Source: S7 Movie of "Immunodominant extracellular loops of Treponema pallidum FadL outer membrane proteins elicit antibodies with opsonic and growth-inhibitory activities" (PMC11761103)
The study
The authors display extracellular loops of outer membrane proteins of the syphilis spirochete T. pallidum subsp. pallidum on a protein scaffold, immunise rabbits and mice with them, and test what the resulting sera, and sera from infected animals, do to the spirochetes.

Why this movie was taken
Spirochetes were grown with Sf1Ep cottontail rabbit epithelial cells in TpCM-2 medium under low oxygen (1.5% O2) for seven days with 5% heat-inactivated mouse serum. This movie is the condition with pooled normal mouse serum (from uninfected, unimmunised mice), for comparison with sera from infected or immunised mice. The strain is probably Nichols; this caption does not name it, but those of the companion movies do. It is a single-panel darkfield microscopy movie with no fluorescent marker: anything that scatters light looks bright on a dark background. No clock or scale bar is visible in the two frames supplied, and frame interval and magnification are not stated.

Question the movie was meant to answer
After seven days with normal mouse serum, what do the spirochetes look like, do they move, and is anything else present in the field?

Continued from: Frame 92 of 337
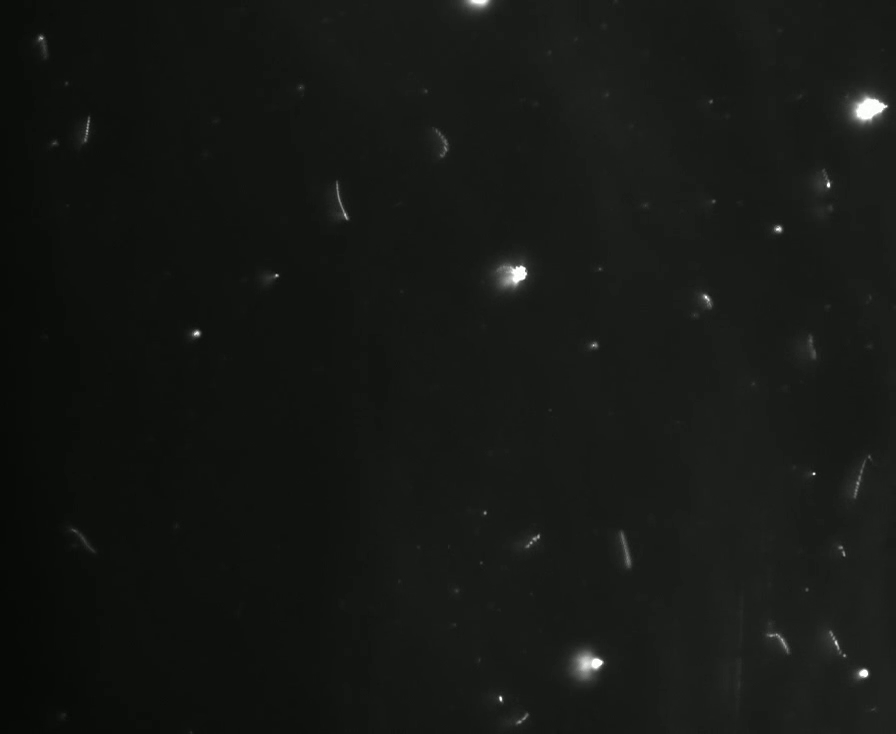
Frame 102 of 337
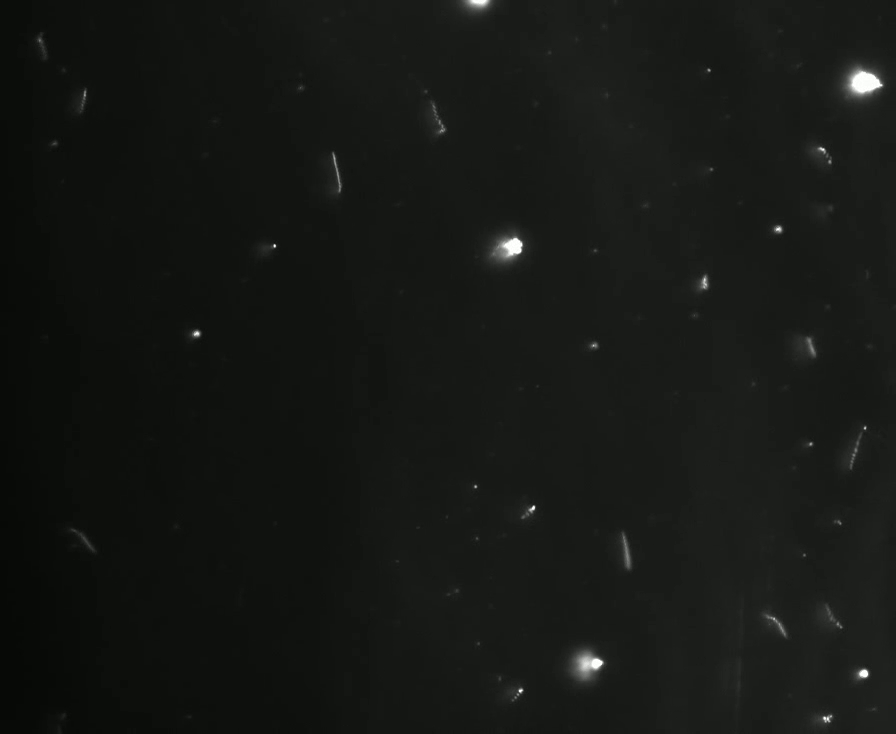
The spirochetes keep flexing and rolling in the slow drift, still without clear swimming. The free cell below the largest clump recovers from a bright tip with a faint tail to a short row of dots, then an arc, supporting tilting through the focal plane and arguing against the break-up considered earlier. The long free cell beside the central one straightens, bows the opposite way, then straightens again; periplasmic flagella could bend it or roll a curved body. The central cell trades its arc for an angled, then hooked lower end.

Near the lower right corner, the beaded cell that had stayed straight now bends briefly into an L and then a softer curve, so it too is probably active. Its hooked neighbour advances less than it and the clumps do, as does a short bright cell right of the central clump, probably because slower fluid nearer the glass carries them.

The attached cell below the largest clump still curves and straightens in place; the anchored and arched cells barely change. Another dotted object, possibly a spirochete, enters from below.

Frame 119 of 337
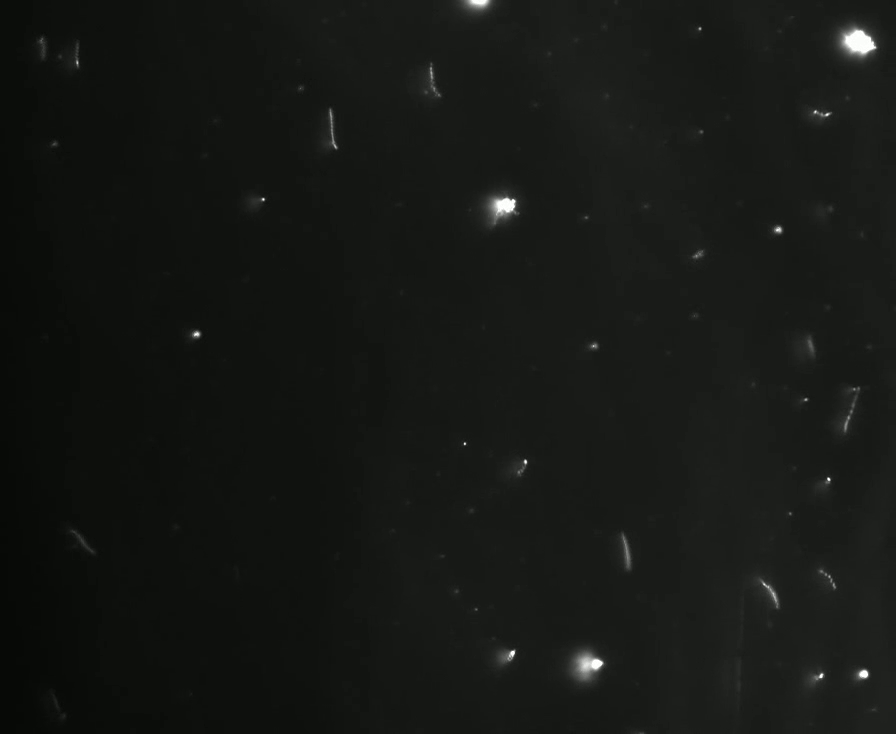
The spirochetes keep flexing and rolling in the slow, still weakening flow, without clear swimming. The free cell below the largest clump goes from an arc through a compact, kinked form to a nearly level row of dots while keeping pace with the clump. A long beaded cell nearer the right edge kinks only its upper end late on, with its coils still resolved. Such local bending fits periplasmic flagella acting near a pole, although rolling could expose an existing hook.

The short bright cell right of the central clump and the hooked cell near the lower right corner again cover only about three-quarters of the clumps' distance. This persistent lag fits slower fluid near the glass, though weak swimming against the flow cannot be excluded.

The attached cell below the largest clump bows, straightens with a bright upper tip, then tilts in place. The anchored cell bows slightly. The dotted object beside the fixed lower clump stretches into a curved line, then shortens, making a tilting spirochete more likely. Another slender, probable cell enters at lower left.

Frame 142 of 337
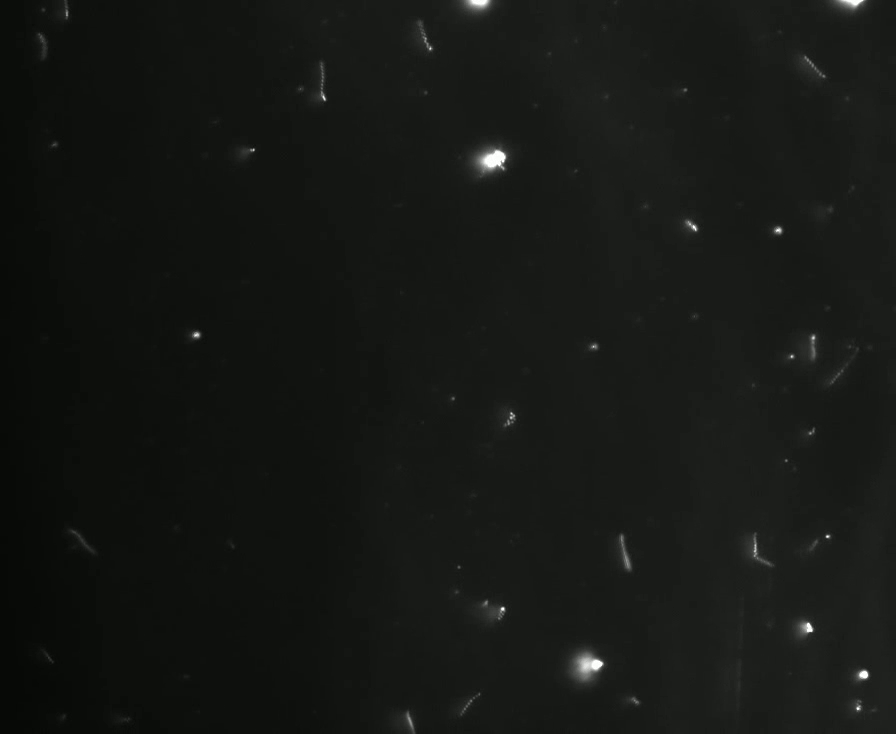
The spirochetes keep flexing and rolling in the weakening flow, still without clear swimming. The clearest change is in a free cell near the lower right corner, left of its beaded neighbour: its arc opens almost straight, then bends the opposite way into an L while it nearly keeps pace with the clumps. Strong bending without net progress fits torque from periplasmic flagella on a flexible body, although rolling could accentuate the angle. The beaded neighbour curls into a compact hook and reopens. The free cell below the largest clump turns from a compressed row of dots into a long, straight, evenly beaded one, as expected of an intact coil tilting into the focal plane.

The central clump now carries two thin projections, a beaded one at lower left and a shorter one at lower right that repeatedly disappears and reappears, so more than one spirochete is probably attached to it.

The short bright cell right of the central clump now covers only about three-fifths of that clump's distance while repeatedly changing outline. It is still probably a tumbling or flexing cell in slower fluid.

The attached cell at upper left curves in place, and the one below the largest clump bows and straightens; the anchored and arched cells barely change. Two more slender cells, one clearly beaded, enter from the lower edge.

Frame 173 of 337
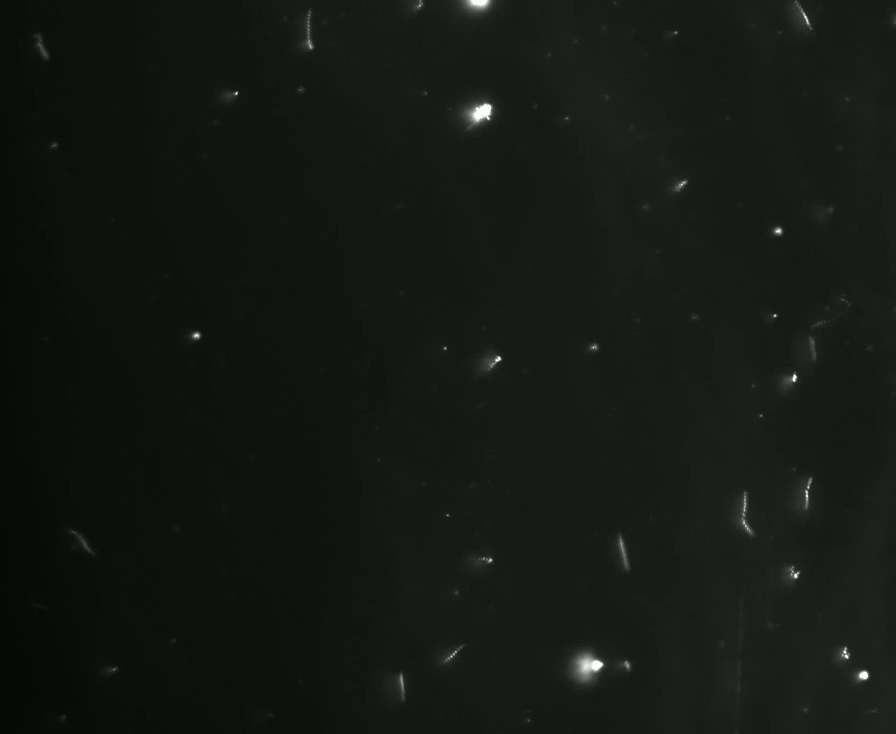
The spirochetes keep flexing and rolling as the flow weakens further, still without clear swimming. The sharply bent cell near the lower right corner holds its L for most of the interval, then opens to a shallow angle with regular dots, so this bend too is reversible in an intact coil. It now trails most free cells, probably in slower fluid.

The central clump's lower-right projection swings, shortens and lengthens within a frame or two, while the beaded one at lower left keeps its place. Tumbling would move both together, so the first is probably a live spirochete attached by one end.

The short bright cell right of that clump covers almost seven-eighths of its distance, and this smaller lag weakens the case for sustained swimming against the flow. Its slope swings through level to the opposite tilt.

A long beaded cell drifts across the attached cell below the exited largest clump, overlaps it in view, and leaves curved without slowing, so no lasting adhesion is evident. The dotted object below the central clump alternates between a row of dots and a bright tip with a faint tail, supporting one coiled cell turning through focus.

The upper-left attached cell straightens somewhat; the anchored cell barely changes, and the arched cell at most flattens briefly.

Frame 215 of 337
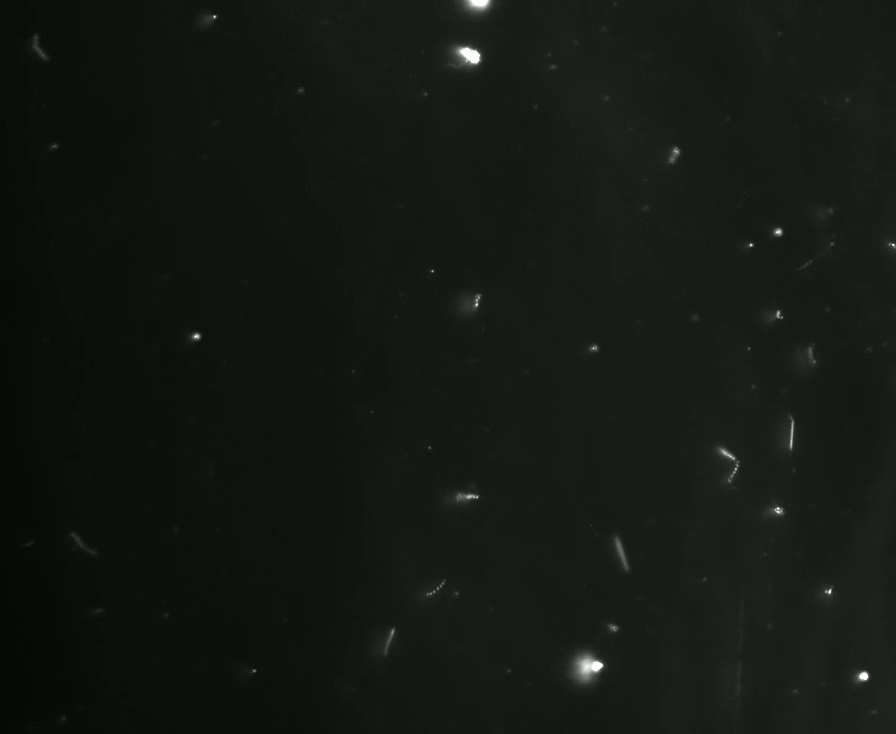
The spirochetes keep flexing and rolling in a slow flow, and the sharply bending cell near the lower right corner again shows it best. Its shallow angle opens nearly straight, its lower half then bows, and within about eight frames the body folds at mid-length to roughly a right angle, with the corner on the opposite side and dots still visible in both arms. A half-roll could switch the side, but the much tighter angle points to active bending of an intact coil, probably by periplasmic flagella. It still rides with the flow.

The arched lower-left cell, held in place and free of any overlapping object, reverses its curve, regains its arch and reverses again several times, then keeps the reversed form. Neither end moves, so it is probably flexing or rolling between fixed ends, and is active after all. The anchored cell leans farther from vertical, from about 13° to 19°, as the flow weakens and veers; the upper-left cell does the same.

The short cell right of the central clump covers only about half the clump's distance, probably nearer the glass. The cell that crossed the attached one breaks in view into two beaded segments, then shows as one straight line again, so its middle had probably dipped out of focus. The attached cell bows in place.

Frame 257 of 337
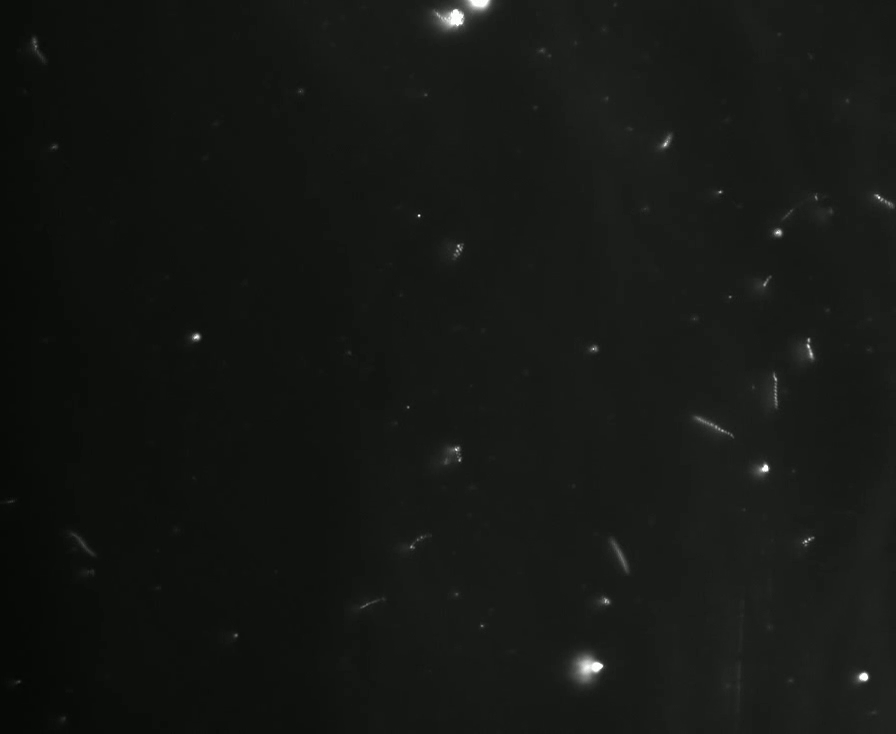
The spirochetes continue to flex and roll in the slow flow, and the sharply bending cell near the right side now shows that even its tightest fold is reversible. It stays folded at first, its lower arm swinging inward, then opens quickly into a nearly straight row of regular dots. It stays almost straight while its slope slowly flattens. A persistent kink or broken envelope would be unlikely to recover like this. Periplasmic flagella bending an intact, elastic body fit better, with rolling perhaps contributing. It rides along with its neighbours, so clear swimming is still absent.

The arched lower-left cell holds its reversed curve for most of the interval, then returns to its original arch near the end, again with both ends in place, which supports activity. The anchored cell leans farther still, from about 19° to 27°, as the slow flow veers.

The cell that crossed the attached one now bows again, while the attached cell changes from a blurred arc to a short beaded line in place. The short cell right of the central clump covers only about a third of that clump's distance, probably because it lies closer to the glass or touches it intermittently. The clump's projection again looks beaded, favouring an attached spirochete.

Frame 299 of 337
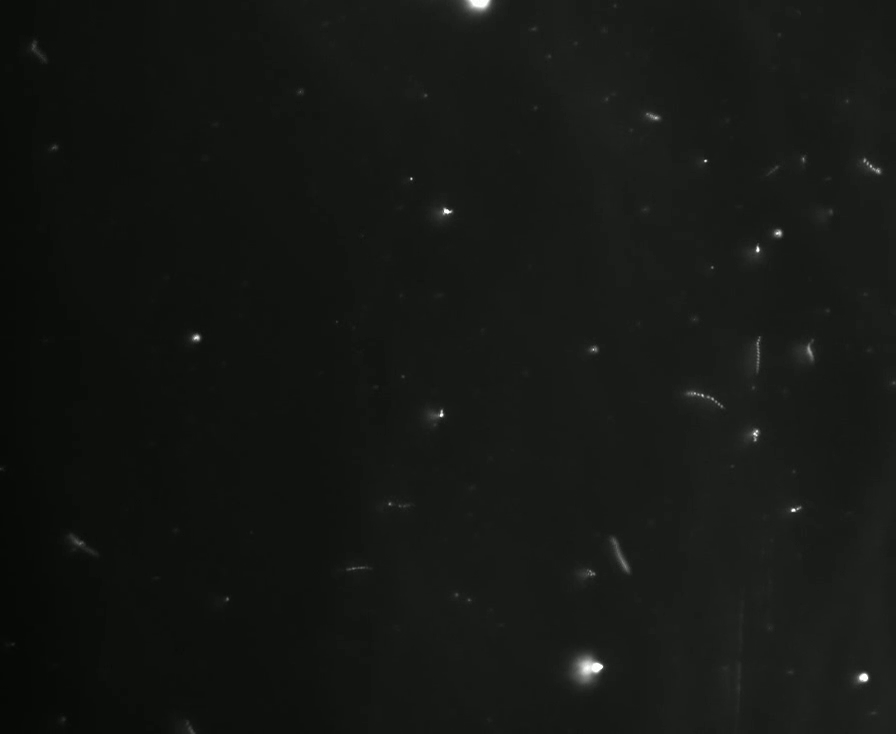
The spirochetes keep flexing and rolling in slow flow, and the long cell near the right side leaves its straight state and begins to reverse its curvature repeatedly. For about twenty frames it stays straight or bows gently upward; it then sags, arches, sags and arches again, each within a few frames and chiefly by moving one end, before settling into an even upward arc of crisp dots. Such fast reversals after a long straight spell show an intact, elastic coil under torque, probably from periplasmic flagella. A half-roll of a curved body could give similar reversals. It now trails most free cells, so its bending gives no clear progress.

The attached cell to its right goes from a blurred straight line to a hook while its position holds. The short cell farther up recovers to about three-quarters of the typical drift while swinging its slope through level, so its lag stays variable.

The arched lower-left cell keeps its original arch until a compact, partly beaded object, probably another spirochete, drifts onto it; its branched look after that is overlap. The anchored cell barely changes. The central clump leaves with a beaded projection still attached, and another slender, probable cell enters at lower left.

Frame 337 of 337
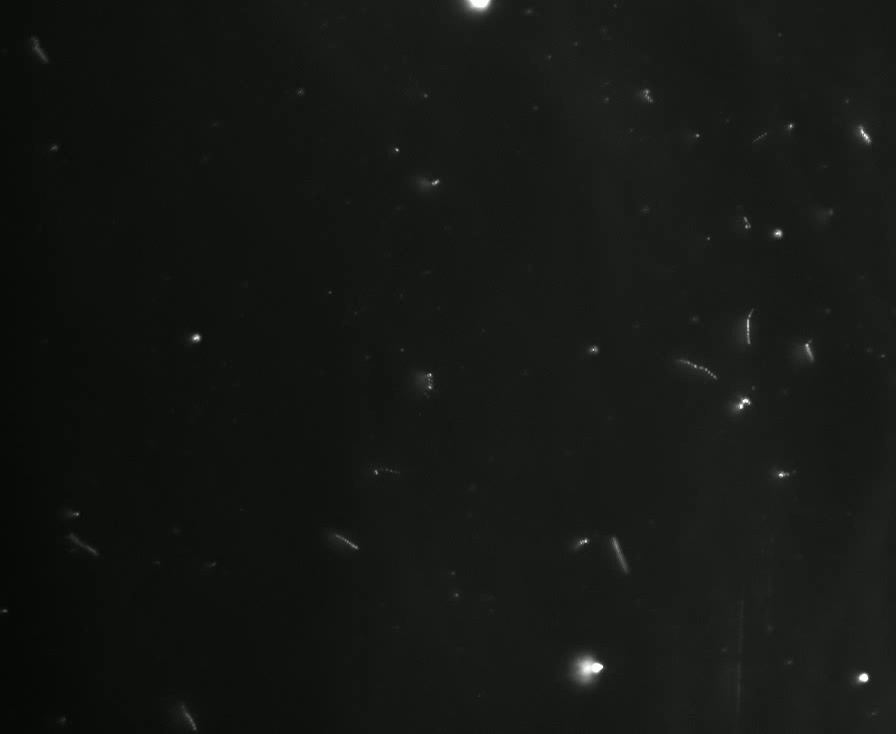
The spirochetes are still flexing and rolling at the end of the movie, and the long cell near the right side now alternates almost rhythmically. It passes from arch to sag and back three times, about twelve frames per cycle, with its coils resolved as dots throughout. A regular cycle fits periplasmic flagella turning a curved elastic body, or bending it from side to side, better than random buffeting. It keeps pace with most free cells, so its earlier lag was temporary, and clear swimming is still absent.

The drifting object separates from the arched lower-left cell, confirming overlap; that cell keeps its arch in the clear, then reverses in the last frames, so it too is probably active. The attached cell to the right of the long one opens from a hook to nearly straight in place; the anchored cell barely changes.

Left of centre, one compact spot repeatedly opens into a small bracket of dots, and another unfolds into a full beaded row for a few frames and collapses again, so both are probably spirochetes turning or folding.

So after seven days in normal mouse serum, many spirochetes remain slender, coiled and motile, alongside clumps and specks. One field cannot measure survival or growth; the other sera must be compared.

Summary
*Treponema pallidum* moves by turning flagella held in the periplasm, between its peptidoglycan and fragile outer membrane; from other work, their torque rolls and bends the whole coiled body. Heat-inactivated normal mouse serum should supply neither active complement nor specific antibody, so this is the undisturbed baseline. No frame interval is given, so times are frame numbers.

At frame 1, about a dozen slender cells lie mostly singly, several with regularly dotted coils. By frame 43 they are flexing. A burst of flow at frame 47 carries free cells and clumps together, then decays for the rest of the movie, from about a quarter of a body length per frame at frame 52 to one-fortieth at the end. Throughout, free cells bend, straighten and reverse their curves without clear swimming, while several attached cells bend in place. Two cells held by one end swing with the flow. One cell bends into an L by frame 142, refolds to about a right angle by frame 206, straightens by frame 234, then alternates arch and sag about every twelve frames from frame 299. At frame 337, spirochetes are still slender, coiled and active. Rolling and tilting through focus probably contribute to many shape changes.

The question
The movie answers it clearly for appearance and partly for movement. After seven days with normal mouse serum, many spirochetes are slender, with regular coils (frames 1, 85, 142, 337); I saw no convincing fragmentation or lasting deformation, though darkfield cannot prove an intact outer membrane. They flex, shown best by attached cells bending in place (frames 43–46, 60–142, 173–257) and by folds that recover (142–234). Net travel is mostly flow, so swimming is not shown. Also present are bright clumps, probably Sf1Ep debris or aggregates, some with beaded projections (frames 79, 150), plus many specks and spots; a few spots unfold into beaded rows (frame 317) and are probably spirochetes. Bending, beaded cells also appear in single companion fields with serum from infected mice or antibodies to BamA loop 4, so a single field cannot measure survival, growth or serum effects.

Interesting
1. Two cells hold their lower ends while the rest swings like a weathervane. The anchored lower-right cell goes from about 24° to 3° off vertical as the flow surges (frames 46–60), then back to about 25° by frame 257 as the flow weakens and veers by about 20°; the upper-left cell follows, whereas the arched cell, apparently held at both ends, keeps its angle while its curve reverses in place. Stable attachment by a single pole has been seen on host cells (PMC13720188); here it would be to glass, so chance sticking is possible. Confidence is high for the pivot and low for adhesion. Compare bare, fibronectin-coated and blocked glass under controlled flow, scoring which part of each cell is fixed.

2. One cell folds near mid-length and recovers with its coils still dotted (frames 198–234). Opposing torques from flagella anchored at both poles, which overlap near mid-body in related treponemes, might buckle a flexible body there. Confidence is high for recovery and low for mechanism. Map bend positions by high-speed three-dimensional imaging, then image flagella in the same cells by cryo-electron tomography.

3. The central clump carries beaded projections (frames 59–263), and one swings and changes length within a frame or two while another stays put (frames 142–158), so at least one is probably a live spirochete attached to host debris. Such clumps could hide bacteria from counts, or from antibody. Confidence is moderate. Stain for *T. pallidum* and Sf1Ep markers, and compare counts before and after gentle dissociation.

